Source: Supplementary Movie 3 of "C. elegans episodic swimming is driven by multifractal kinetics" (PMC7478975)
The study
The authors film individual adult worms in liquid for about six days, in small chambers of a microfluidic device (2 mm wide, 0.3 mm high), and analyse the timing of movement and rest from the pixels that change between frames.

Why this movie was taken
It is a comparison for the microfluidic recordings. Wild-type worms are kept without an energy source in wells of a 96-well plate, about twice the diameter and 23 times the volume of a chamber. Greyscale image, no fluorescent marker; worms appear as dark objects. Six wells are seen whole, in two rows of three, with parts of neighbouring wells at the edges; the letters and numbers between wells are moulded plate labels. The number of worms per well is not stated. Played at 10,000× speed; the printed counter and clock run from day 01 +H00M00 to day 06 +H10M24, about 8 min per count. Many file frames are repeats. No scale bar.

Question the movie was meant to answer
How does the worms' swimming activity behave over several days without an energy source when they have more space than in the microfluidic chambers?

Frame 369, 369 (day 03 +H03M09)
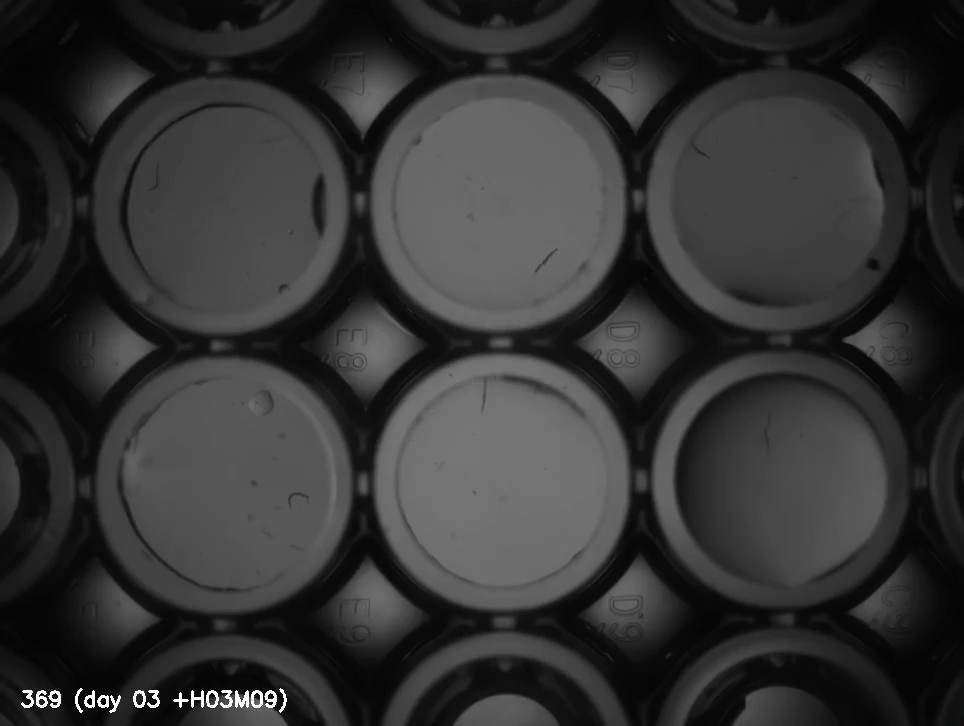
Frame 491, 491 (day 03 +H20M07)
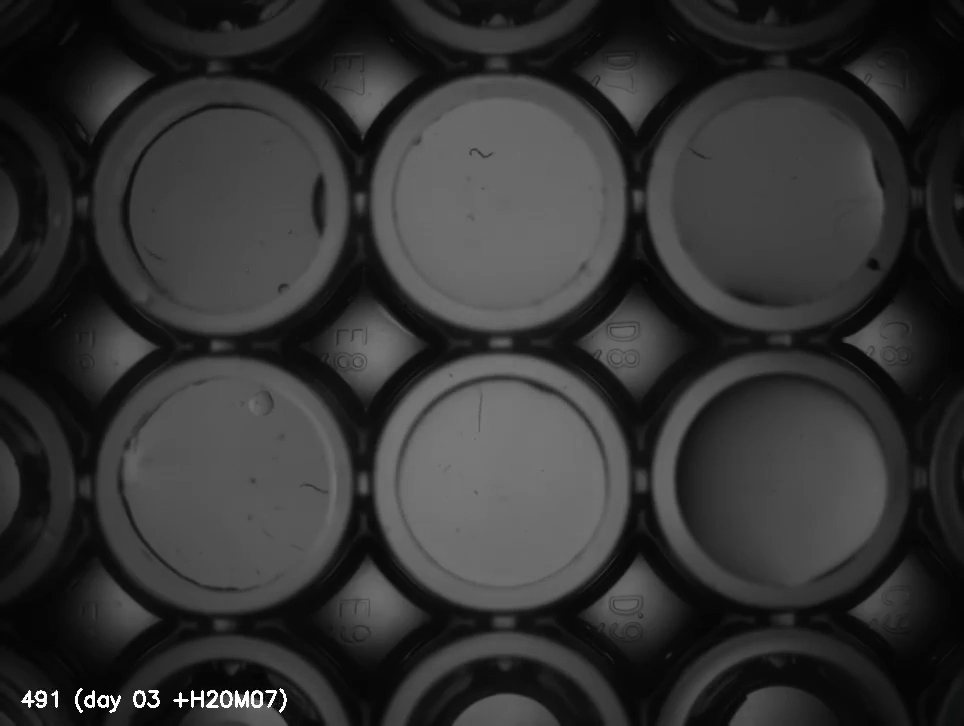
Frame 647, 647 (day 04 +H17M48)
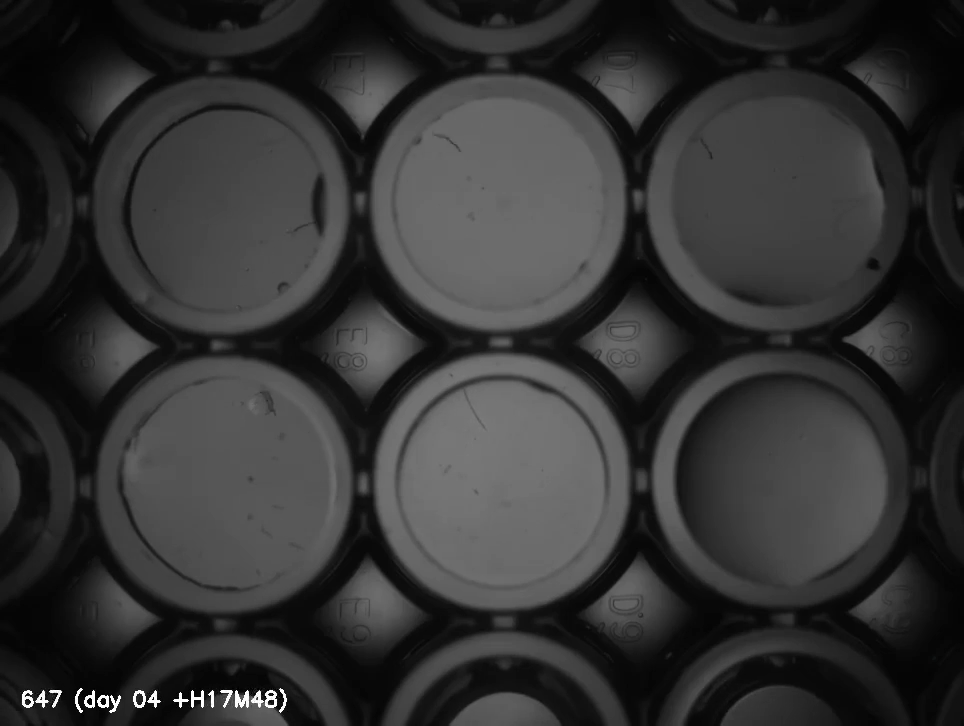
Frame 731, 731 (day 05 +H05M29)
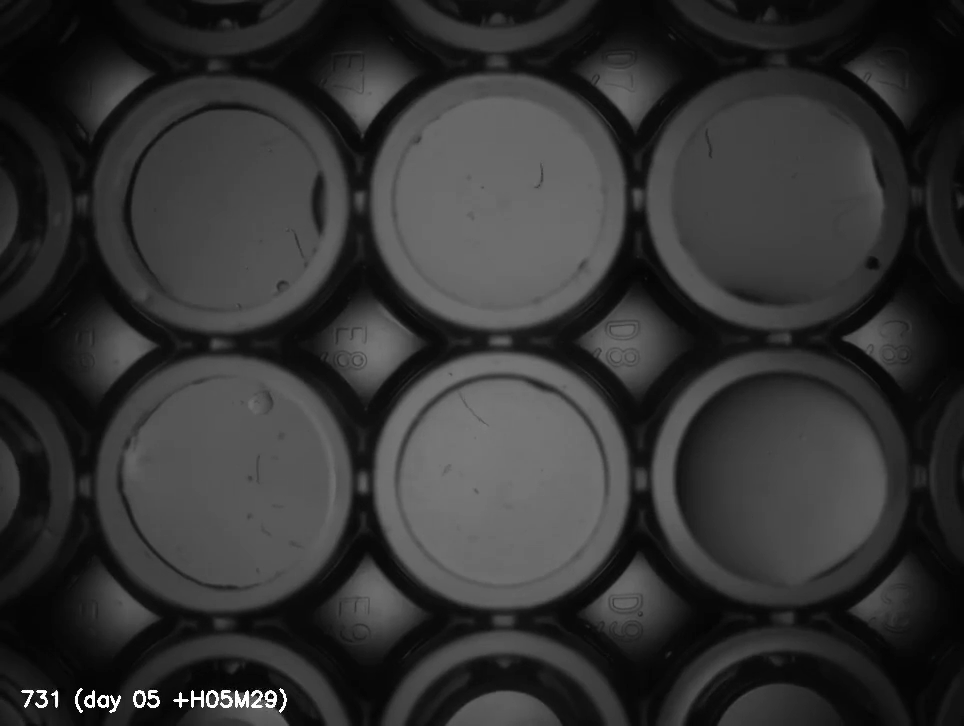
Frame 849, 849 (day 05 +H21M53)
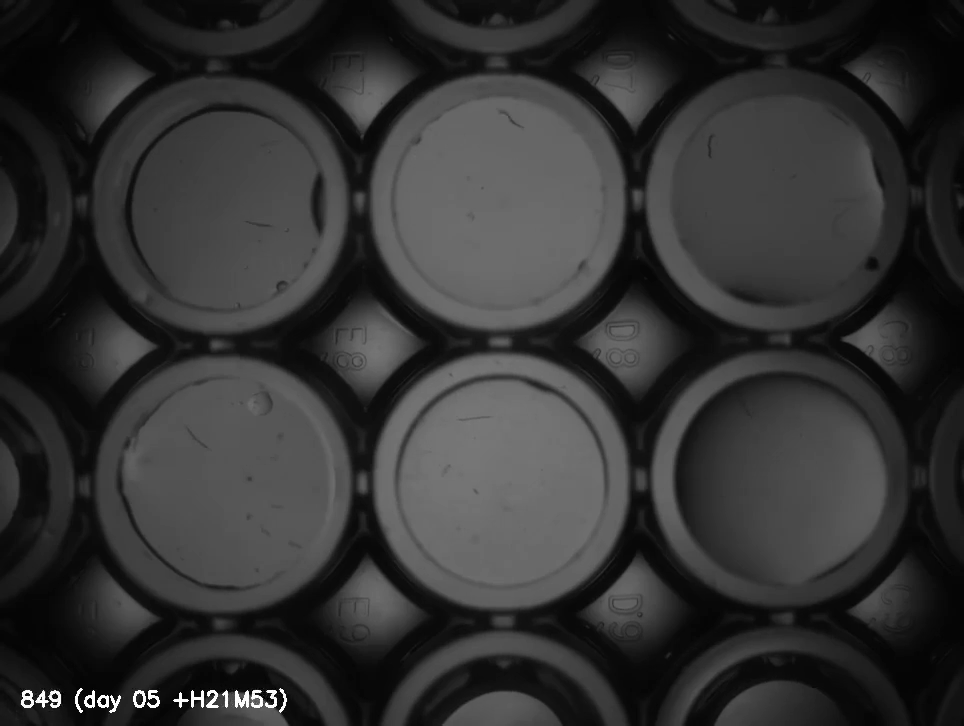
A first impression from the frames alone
Hours-long near-stillness that reverses, late in starvation. Seen: the lower right worm holds one slanted pose for about five hours and is later curved elsewhere. The upper left worm keeps nearly the same outline for up to three hours at a time beside one wall (for example clocks 644-647, 724-731 and the similar straight poses at 778-831). By clock 849 it has moved inward, and it still rebends at 939. The upper middle worm also holds a pose for about 2.5 h before moving off. Known: quiescent bouts reported for worms swimming for a few hours usually last minutes. Inference: prolonged starvation may lengthen rest or produce a second, deeper and reversible state that can be mistaken for exhaustion or death. Feeble movement between samples remains possible.

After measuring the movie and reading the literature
One starving worm paused for hours, then moved
In snapshots 17 minutes apart, one of six worms kept in liquid without food stayed almost unmoved for two to three hours twice and then bent and travelled again, which fits the long rests this paper already describes and does not show a separate state.

What the claim needs most could not be tested: whether the worm was still between snapshots 16.7 minutes apart, whether a touch would rouse it, and whether such holds are absent with an energy source. Movie 4, the natural control, is too noisy; its untrusted count does not show absence.

What is seen is narrower than first reported. One of six wells shows a reversing hold. From frame 719 to 743 (99.7-103.1 h) the upper left worm slides slightly and then stays almost unchanged for 2.2 h by a strict rule, against 46-206 changed pixels per step beforehand. It then bends and moves. A second hold at 755-775 is nearly as still but fails the strict rule because of small changes. The worm later curls, travels and re-poses, so it was neither dead nor finished. The poses at 778-831 are not one hold.

The other cases count against a general claim. The lower right worm shifts in most steps of its 4.4 h, is partly defocused and leaves view. The upper middle worm creeps or changes its curve. The lower middle well holds a warning: a thin straight body stays unchanged for 12.2 h and then tilts, several times over, yet no swimming is seen. It may be a dead or dying worm displaced passively, so a shift after stillness is not recovery by itself. The upper right and lower left worms do not clearly resume by the end.

In Movie 2, without an energy source, 6 of 108 chamber positions passed a similar rule in the first 62 h and four are clear by eye, the longest 4.2 h. Holds of this length therefore occur by the second or third day. Late frames there are spoiled by field movement.

The source paper covers the general phenomenon. Its inactive times have no characteristic scale, long rests become commoner in the low-motility period, and its closing figure gives seconds to hours. Figures 2 and S5 plot long gaps followed by activity, S5A even with an energy source. Yet its text says hundreds of seconds, which makes an unbroken hold of hours unusual. Other work finds more adult sleep on starvation, with bouts usually of minutes.

The best reading for this one worm is a long rest or a string of rests with feeble movement between. A particle touching its tip in both holds may have contributed. Cause and mechanism are untested. What is left beyond the paper is one example, and the original 50-ms frames through 719-775 would show whether the stillness was continuous.

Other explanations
1. Feeble local movement between samples joining several rests into one apparent hold: about 50% likely to contribute. For: creep inside hold 1, hold 2, lower right and upper middle. Against: 0-5 px for seven consecutive steps in hold 1. 
2. Worm caught on a particle or surface: about 15%. For: one tip lies beside the same bright particle in both upper left holds. Against: it re-poses and leaves; four Movie 2 worms rest similarly, although some of those also lie beside marks. 
3. Separate, deeper, reversible state: about 5%. For: long compared with published bouts. Against: no separate time scale in the paper's distributions; no arousal test. 
4. Codec freezing, defocus or a hidden worm: about 5% for upper left, likely for part of lower right. For: exact zeros, H265 compression. Against: the same box registers real moves. 
5. Passive shifting of a dead or dying worm: likely for lower middle (about 65%), unlikely (under 5%) for upper left, which bends and travels.

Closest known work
PMC7478975 (opened, source, nearest): inactive times lengthen in late starvation and then end spontaneously. What is left as new: only a described example, 1 of 6 well worms holding nearly one pose for 2-3 h. 
PMC2834598 (opened): swimming alternates with quiescence of minutes, egl-4 dependent; 180-min assays, no multi-day starvation. 
PMC7939084 (opened): adult sleep rises over 12 h in buffer and with prestarvation; median bout under 2 min, 1% of hypoxic bouts over 30 min. 
PMC6264389 (opened): adults starved 24 h sleep a median 31% of the time, needing RIS; not a six-day swim. 
PMC7057233, PMC6089596 (passages opened): adult reproductive diapause, reversed by refeeding, whereas here no food is given. 
PMC6834590 (abstract only): brief microfluidic-induced sleep.

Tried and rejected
Static-background segmentation locked on to rims and debris; a rolling version returned nothing and a faster one still picked up rim objects, so their runs are not used alone. Whole-well counts gave false stillness when a worm left the circle. Fixed boxes in a check report upper left still from 933 and lower left from 819 or 889 to the end; the upper left value is false because the worm had left that box, and the lower left values are not used. First Movie 2 count (67 events in 42 of 108) was mostly whole-field motion and was replaced by the first 62 h. Movie 4 counts (36 events in 32 of 108) rejected as noise-limited. Lower middle, first a candidate for the longest hold, rejected because no swimming follows.

